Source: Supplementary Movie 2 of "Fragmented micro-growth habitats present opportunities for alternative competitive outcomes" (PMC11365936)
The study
The authors grow pairs of bacterial strains together in picolitre water-in-oil droplets, each seeded with a few founder cells, and compare them with the same pairs in mixed liquid culture. Growth in droplets is followed by fluorescence microscopy.

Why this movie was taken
It follows one droplet holding two Pseudomonas protegens strains that share one carbon source (10 mM succinate, per the legend). CHA0 constitutively expresses a green fluorescent protein (GFP; green); Pf-5 constitutively expresses mScarlet-I (magenta). Both labels are made inside the cells. CHA0 was already known to be able to make tailocins (phage tail-like particles), to which Pf-5 is sensitive; production is rare and needs a stress trigger. Single panel, 115 frames of 308 x 308 pixels. For time-lapse work the methods describe droplets squeezed in a 10 µm high chamber, 20x objective, bright field plus green and red fluorescence, one image every 10 min; the interval is not stated for this file. No clock or scale bar is visible in the first and last frames; droplets were made about 40 µm wide before squeezing.

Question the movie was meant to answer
How do the amount, shape and distribution of the green and magenta signals in the droplet change over time?

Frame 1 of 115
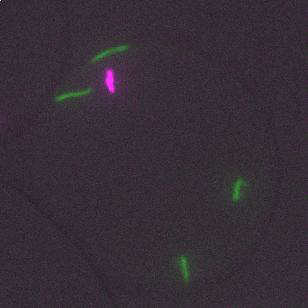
Two closely related Pseudomonas protegens strains share one closed droplet, where they draw on the same succinate and whatever either releases stays with the other. CHA0 carries GFP and Pf-5 carries mScarlet-I, both in the cytoplasm, so each compact signal marks a cell body with its envelope still holding protein in. Normally both strains would oxidise succinate, elongate and divide until it runs out, and the share each takes would depend on founder number, lag and growth rate. CHA0 can add killing: a producer lyses itself explosively to release tailocins, and one of its two tailocins kills Pf-5 (PMC7815802). With so few founders, one rare lysis could decide the droplet's outcome, whereas in mixed liquid culture such events are averaged over many cells. The movie can test whether growth alone sets the outcome.

For now the droplet is at its founding stage: four separate GFP-labelled CHA0 bodies and one mScarlet-I-labelled Pf-5 body lie in mostly empty medium. Two CHA0 bodies look long and slightly curved, yet all four carry nearly the same total GFP, so the long ones are probably single cells swimming during the exposure; cells close to division remain possible. Pf-5's stronger signal reflects its reporter and display settings, not greater fitness. No lysis or killing is evident.

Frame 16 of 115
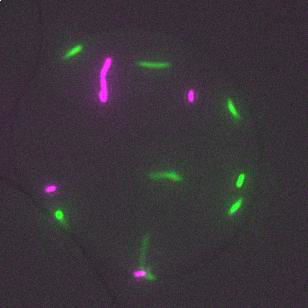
Both strains are now growing on the succinate, and neither has gained a visible advantage. CHA0 has gone from four bodies to about eight, roughly one doubling. Pf-5 now has three short bodies and one long, kinked one. A second, dimmer Pf-5 appeared too early and too unlike the bright one to be its sister, so the droplet probably had two Pf-5 founders, not one as I first counted; cells can leave focus.

The dim Pf-5 line has probably produced the short cells. The bright one has nearly doubled in length without visibly separating, so it is probably a filament or unseparated chain, perhaps with delayed division.

CHA0 is also motile: faint streaks briefly traced long arcs along the droplet wall, probably flagellated cells swimming during the exposure. This favours motion blur for the long founders in frame 1. Swimming also mixes the strains, so any released tailocin would meet targets readily. GFP and mScarlet-I remain in compact or moving bodies, with no sign of lysis.

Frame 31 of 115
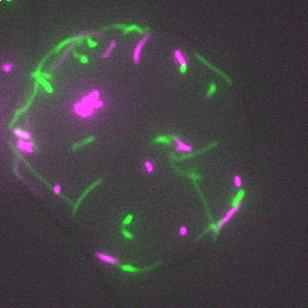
Both strains are still growing, and Pf-5 is catching up. From four bodies it has reached about a dozen plus a cluster, so at least one and a half doublings, while CHA0 has gone from about eight to perhaps 18, roughly one. The CHA0 count is rough because swimmers smear and cross. Bodies beyond the upper-left wall probably belong to neighbouring droplets.

A compact, lobed Pf-5 cluster has formed, settled and grown. It seems to drift until about frame 26, then stays at one place near the upper-left wall while swimmers pass around it, and its footprint roughly doubles between frames 23 and 31. It probably descends from the bright kinked founder, though I could not trace that lineage continuously. Its lobes suggest daughters that divide but stay attached, which favours my unseparated chain over a filament; sticking of separate cells is also possible. Its fixed position suggests weak adhesion to the chamber or simply a group that cannot swim.

Pf-5 swims too: smeared mScarlet-I arcs now follow the wall alongside CHA0's. In other systems, swimmers collect at curved boundaries because they keep pushing against them. Overlapping signals there are probably crossing cells, not exchanged protein. Neither strain shows clear lysis, so growth and cell separation explain the changes so far.

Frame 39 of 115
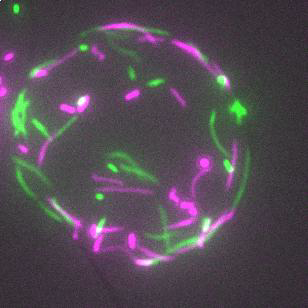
Both strains are still multiplying, and the Pf-5 cluster has come apart where it stood. It stayed compact at the same place until frame 37, with a CHA0 cell lying against it in several images, then over the last two frames shrank to two or three short bodies, while free Pf-5 cells became more numerous elsewhere. Release of separate daughters is the likeliest cause: mass lysis should have spilled mScarlet-I into the medium, and I see no such rise. This argues further against one long filament, but cannot tell late septum splitting from weak adhesion. Some cells may also have left focus.

Each strain now has roughly 25 to 30 visible bodies, though smears and overlaps make this rough. Part of Pf-5's gain is redistribution from the cluster, not new growth. Both strains swim along the wall and across the interior, so they are well mixed. Star-shaped or tangled CHA0 signals are probably cells pivoting during exposure. A few Pf-5 bodies look large and round, one with a ring-like outline at frame 37 and one at the end of a curved swimming trail now, so this look belongs to living cells seen end-on or out of focus and is not evidence of lysis.

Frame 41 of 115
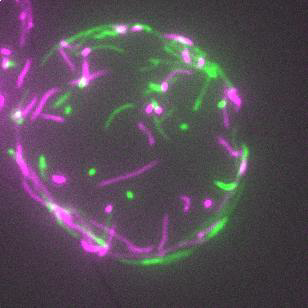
Little has changed in two frames: swimming has redistributed both strains, but neither has clearly gained or lost cells. Almost no body can be followed from one image to the next, so cells redistribute across much of the droplet between exposures, and local changes in GFP or mScarlet-I cannot be read as birth or death. Such mixing would keep succinate even and carry any tailocin quickly to Pf-5.

One contact may be more lasting. A small mixed group of Pf-5 with a CHA0 cell stays close to the spot where the Pf-5 cluster stood, within about two cell lengths, so it may be the cluster's remnant with a CHA0 cell stuck to it, although chance overlap remains possible. The Pf-5 clump at the lower wall is not fixed in the same way: between the two frames it lies in clearly different places along the wall, so it is probably a passing crowd of swimmers.

The mScarlet-I haze strengthens toward the neighbouring droplet, which holds bright Pf-5 cells, so it is more likely out-of-focus light than leakage. Compact bodies of both strains persist, with no clear lysis.

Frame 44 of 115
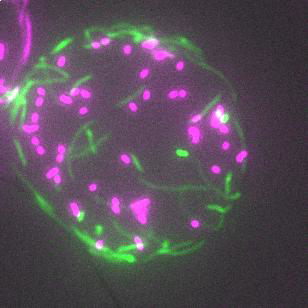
Pf-5 has abruptly stopped swimming throughout this droplet, while CHA0 swims on. Pf-5 still smeared along the wall one frame earlier; now nearly every Pf-5 cell is a sharp, short rod or oval scattered through the interior, with a few clumps, while many CHA0 cells still leave long streaks. Pf-5 in the neighbouring droplet also still smears, so a focus or exposure artefact is unlikely, and succinate or oxygen shortage should have slowed CHA0 too. In the study's other droplet of the same pair, Pf-5 also swims on at this stage.

A strain-specific agent confined to this droplet fits best, probably tailocins from one or a few lysed CHA0 cells: CHA0's tailocin kills Pf-5 even at a distance (PMC7815802). Related tailocins collapse the proton motive force (PMC12694933), which drives flagella. CHA0 also carries a phage that attacks Pf-5 (PMC7815802), but infection should not stop all cells almost at once. I cannot identify the lysis itself. Tailocin-producing CHA0 cells become spherical just before bursting (PMC7815802), and a large, round, bright CHA0 body lay near the wall one frame earlier, but a similar body lies close to that spot now, so it is only a candidate.

Pf-5 numbers are about the same as one frame earlier. The cells retain mScarlet-I, so they have not burst, and death is not yet shown.

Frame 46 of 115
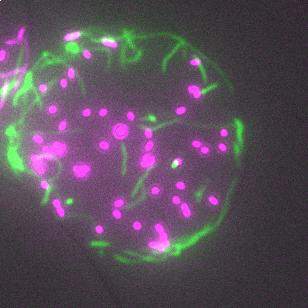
Pf-5 remains paralysed, but its cells still look intact. Most are sharp rods or ovals with no swimming trail, although they shift position between frames, as drifting cells stirred by CHA0 would. Their typical width has not changed since they stopped, so there is no clear general swelling or loss of rod shape. A few large, round mScarlet-I bodies are present, and one has a ring-like outline, but round and ringed Pf-5 bodies were already visible while the strain was swimming. They are more likely cells seen end-on or out of focus, or small clumps, than cells about to burst, though some damage cannot be excluded.

The mScarlet-I glow inside the droplet is stronger among the crowded Pf-5 cells but stays low where there are few of them. Protein free in the medium should even out within minutes, so this patchiness points to light from cells above and below focus, not yet to leakage. Pf-5 numbers have not clearly fallen.

CHA0 still swims along the wall and through the interior, so the paralysis remains specific to Pf-5. This fits tailocins, though the releasing cell remains unidentified. Lost motility with an intact envelope is what membrane depolarisation would produce first.

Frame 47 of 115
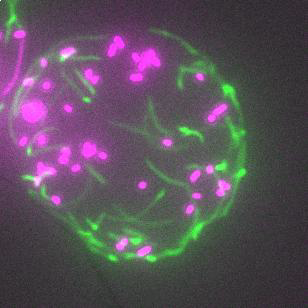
Pf-5 remains paralysed and its cells now appear to be gathering into groups. Fewer lie alone than one frame ago, and more sit in pairs, short chains and a large irregular clump near the upper wall. Cells that cannot swim still diffuse, and CHA0's swimming stirs them, so they can collide and stick; a changed surface on damaged cells might help, but that is a guess. The lower count of separate Pf-5 bodies therefore need not mean that cells have disappeared.

The mScarlet-I glow still follows the cells: it has fallen where Pf-5 has moved away from the centre and is strongest near the clump, the large round body and the neighbouring droplet. Spilled protein would not fall again or stay patchy, so most Pf-5 envelopes are probably still holding their contents. Several round bodies are no longer evident and one much larger one has appeared, so some were probably clumps or defocused cells, not swollen ones.

CHA0 still leaves long trails, and Pf-5 next door still smears along its wall, so the paralysis remains specific to this strain and droplet.

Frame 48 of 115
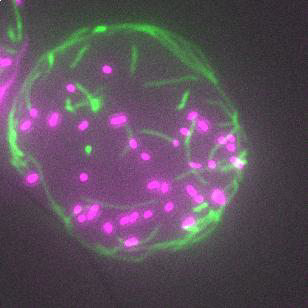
Pf-5 remains paralysed but has not aggregated stably: the large clump near the upper wall is gone, and most Pf-5 cells again lie as single rods, ovals or pairs through the interior and toward the lower and right sides. I therefore read too much into the gathering one frame ago; it was probably chance crowding or weak contact, undone by diffusion and CHA0's stirring. About 35 to 40 Pf-5 bodies remain, so there is at most a small loss.

The largest round body is also missing; it could have burst, dispersed as a clump or left focus. The mScarlet-I glow has moved with the cells: it is stronger across the centre and lower side, where Pf-5 now lies, and weaker in the nearly empty upper part, which is no brighter than other cell-poor regions were just after the paralysis. Spilled protein would fill that part too, so large-scale leakage has not begun. Slight leakage from a few cells would be hidden by this glow.

CHA0 still swims vigorously, with dense trails along the wall. One compact, round CHA0 body is probably a cell seen end-on, not evidence of lysis. Four frames after losing motility, most Pf-5 cells therefore still keep their protein in.

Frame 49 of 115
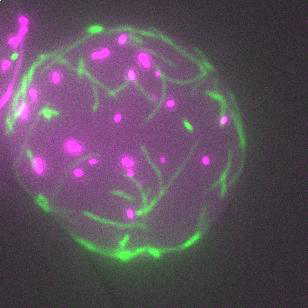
Pf-5 now appears to be lysing, five frames after it stopped swimming. Its visible bodies have fallen by a third to a half, to just over 20, and the lower right, crowded one frame ago, is nearly empty of them. Clumping alone is unlikely to explain this, because only a few enlarged bodies are present, too few to hold all the missing cells. At the same time the mScarlet-I haze has risen everywhere, about doubling even in the parts of the droplet farthest from any Pf-5 cell, and it ends at the wall. That is what burst cells would do by spilling protein that then mixes through the medium and is confined by the oil. Until now the glow had followed the cells. Some Pf-5 may have left focus, so the next frames must confirm the loss.

Two small, dim Pf-5 bodies may be partly emptied cells or cells out of focus. The delay suggests that tailocins, if responsible, first stop flagella by depolarising the membrane, with envelope failure following later. CHA0 still leaves long trails, so it remains energised and apparently resistant.

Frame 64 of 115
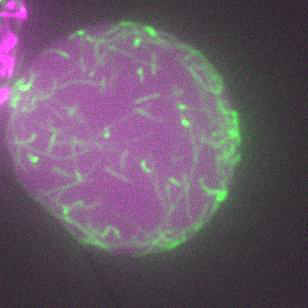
The Pf-5 population in this droplet has lysed completely, confirming the loss I suspected at frame 49. About 20 bodies fell to fewer than ten within two frames and to one by frame 54, and none has been evident since frame 56. As they vanished, the mScarlet-I haze climbed steeply to about frame 53 and then levelled off. With no intact Pf-5 left inside, this haze, which fills the droplet and ends at its wall, must be mostly spilled protein. It persists, so the released mScarlet-I is fairly stable and retained by the oil.

Next door, bright Pf-5 bodies remain, some still smearing as they swim, so the killing is confined to this droplet. This fits tailocins from a rare CHA0 lysis. On surfaces, one lysing CHA0 cell kills about 18 Pf-5 on average (PMC7815802); here several lyses, or one in a well-stirred droplet, would be needed for about 50 cells. A phage from CHA0 or another toxin is possible, and the source cell was never identified.

CHA0 keeps swimming and has become denser, with many more short trails through the interior and total GFP up by about a third, so it has probably multiplied. It no longer shares the remaining succinate, and may also feed on lysed Pf-5, which is a guess.

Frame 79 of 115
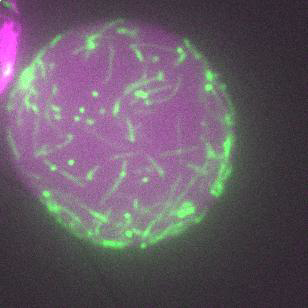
CHA0 now has the droplet to itself, and part of its population is probably slowing down. Many cells still swim and leave trails, but more now appear as short, sharp bodies scattered through the interior, mostly in the last few frames. Some may be cells seen end-on. Unlike Pf-5's abrupt, complete paralysis, this change is partial and gradual, so falling succinate or oxygen is a better guess than tailocin attack. Sharper cells are also easier to count, so further growth is uncertain.

Earlier, CHA0 crowded densely against one stretch of wall, thinned there, regrouped farther along, then mostly dispersed. Such reversible crowding suggests wall trapping or chemotaxis, perhaps toward oxygen, rather than a fixed biofilm.

No intact Pf-5 has reappeared, so no survivors have visibly regrown, and the mScarlet-I haze persists without clear decay. The neighbouring droplet holds some CHA0 as well as abundant Pf-5, so sharing a droplet does not by itself quickly eliminate Pf-5, consistent with a rare trigger.

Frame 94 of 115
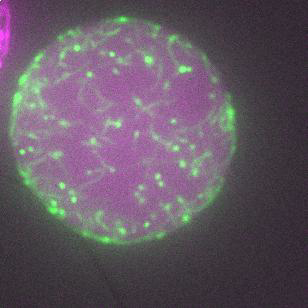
CHA0 is continuing its gradual shift from fast swimming toward a quieter state, probably as succinate or oxygen runs low. Long, straight trails have become scarcer and the remaining ones are mostly faint, short or looping, while more CHA0 cells show as small, compact bodies throughout the interior. Many look shorter than before. In other Pseudomonas cultures, cells often shorten on entering stationary phase, dividing without regaining full length, but less motion blur or an end-on view could give the same look. More bodies are countable, yet slower cells are easier to count, so a rise in number is not secure.

CHA0 still gathers in wall patches that form, move and disperse, so enough cells remain motile to prevent a fixed film. Nothing resembles Pf-5's sudden paralysis and lysis, which again argues against self-killing. No Pf-5 cell has regrown, and the released mScarlet-I still fills the droplet with little, if any, fading. Pf-5 persists next door.

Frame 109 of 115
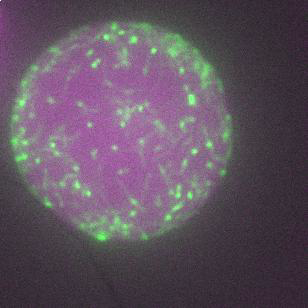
CHA0 has settled into a slower, still-motile state, with no clear growth and no sign of a second round of killing. Looping and smeared trails still appear in most frames, but they are faint and few: long ones remain less than half as common as around frame 75, and most cells show as short, compact bodies. The slowdown I described at frame 94 has therefore held rather than reversed. The number of compact bodies is steady and total GFP has slipped by about a tenth, which argues against further growth; bleaching or less GFP per cell could explain the fall without any death. Low succinate or oxygen remains a guess. CHA0 patches at the wall still move: the lower-left wall thinned, refilled and thinned again as cells gathered at the bottom and upper right, so these cells are not held in a fixed film.

No intact Pf-5 has returned, and the spilled mScarlet-I still fills the droplet, only about 7% dimmer than at its peak. The droplet is 3 to 4% narrower than at frame 64, probably through water loss into the oil, which would concentrate the protein, so a little more may have been bleached or degraded than the brightness shows. The neighbouring droplet has largely left view, so its Pf-5 can no longer be assessed.

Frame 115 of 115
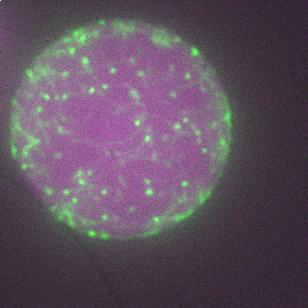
CHA0 ends the movie as the only strain with visible intact cells in this droplet, still motile but slow and with no clear net growth. Its wall groups keep dispersing and re-forming, a few faint trails appear just before the last image, and the last image again shows mostly compact bodies. The mix varies from frame to frame, but long trails have stayed scarce since about frame 80, so the slowdown I proposed at frame 94 looks lasting. Shortage of succinate or oxygen is its likeliest cause but remains unproven.

Pf-5 has not regrown, so any survivor is out of view or not multiplying detectably. Its released mScarlet-I still fills the droplet, only slightly faded, a lasting record of the lysis.

Growth alone did not set this outcome: Pf-5 was keeping pace with CHA0 until it was suddenly paralysed and then lysed. In the study's other droplet of the same two strains, both still have intact cells at the end, so sharing a droplet is not enough to kill Pf-5. Tailocins remain the best explanation, but proof would need a tailocin-deficient CHA0, and two droplets cannot show how often this happens.

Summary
Two Pseudomonas protegens strains shared one closed droplet, where succinate, motility and released substances linked their fates. From about four CHA0 and probably two Pf-5 founders, both multiplied to roughly 25–30 visible bodies each by frame 39, swimming and mixing, so neither was clearly winning. At frame 44 Pf-5 abruptly stopped swimming while CHA0 swam on. Pf-5 cells kept their protein until frame 48; from frame 49 they vanished as mScarlet-I spread through the medium, and none was evident from frame 56. CHA0 became denser by frame 64, slowed from about frame 80, and stayed motile without clear net growth to frame 115. If the methods' 10 min interval applies, paralysis came at about 7 h, the first clear loss at 8 h, complete loss by 9.2 h and the end at 19 h.

Tailocins from one or a few lysed CHA0 cells fit best: CHA0's tailocin kills Pf-5 (PMC7815802), related ones collapse the proton motive force (PMC12694933), and the oil would confine them here. In the study's other droplet of the same pair, both strains survive to the end, consistent with a rare trigger. The releasing cell was never identified, and a phage from CHA0, to which Pf-5 is also sensitive (PMC7815802), or another strain-specific toxin remains possible.

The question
The movie answers this clearly for signal shape and distribution, and approximately for amount. GFP began in four CHA0 bodies (frame 1), stayed in rods, swimming trails and shifting wall groups, and rose in total until about frame 83, then fell by about a fifth, without visible cell loss. mScarlet-I first increased in Pf-5 rods, a temporary cluster and swimming trails (frames 16–43), then sat in sharp, non-swimming bodies with only a patchy glow around them (frames 44–48). It became diffuse as Pf-5 lysed (frames 49–56), levelled off by about frame 60, and filled the droplet to the end, fading by only about 7%. Cell counts are rough because of swimming, overlap and focus, and bright cells saturate the display, so totals are approximate. Tailocins as the cause are inferred, not shown.

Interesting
First, Pf-5 lost motility five frames before its bodies disappeared in large numbers, and cell width and the medium's mScarlet-I hardly changed in between. This could mean that loss of membrane energy precedes envelope failure. I am confident of the order, but not of the mechanism. A membrane-potential dye and a dye that enters only damaged cells, imaged every few seconds with purified tailocins, would test it.

Second, an early Pf-5 cluster settled at one place, grew and then came apart at frames 38–39, before the killing. It could reflect delayed daughter separation or weak adhesion. CHA0 forms similar clusters in the study's other droplet, so this is not peculiar to Pf-5. I am fairly sure of the dispersal, less so of its cause. Lineage tracking with a membrane dye in single-strain droplets would distinguish these.

Third, CHA0 kept moving and regrouping at the wall, though more slowly, after clear growth ended. It may retain an energy source, perhaps lysed Pf-5, or follow oxygen; both are guesses. I am confident of the continued motility and the slowdown, moderately so of the growth arrest. Oxygen sensing, added Pf-5 lysate and a chemotaxis mutant would test these ideas.

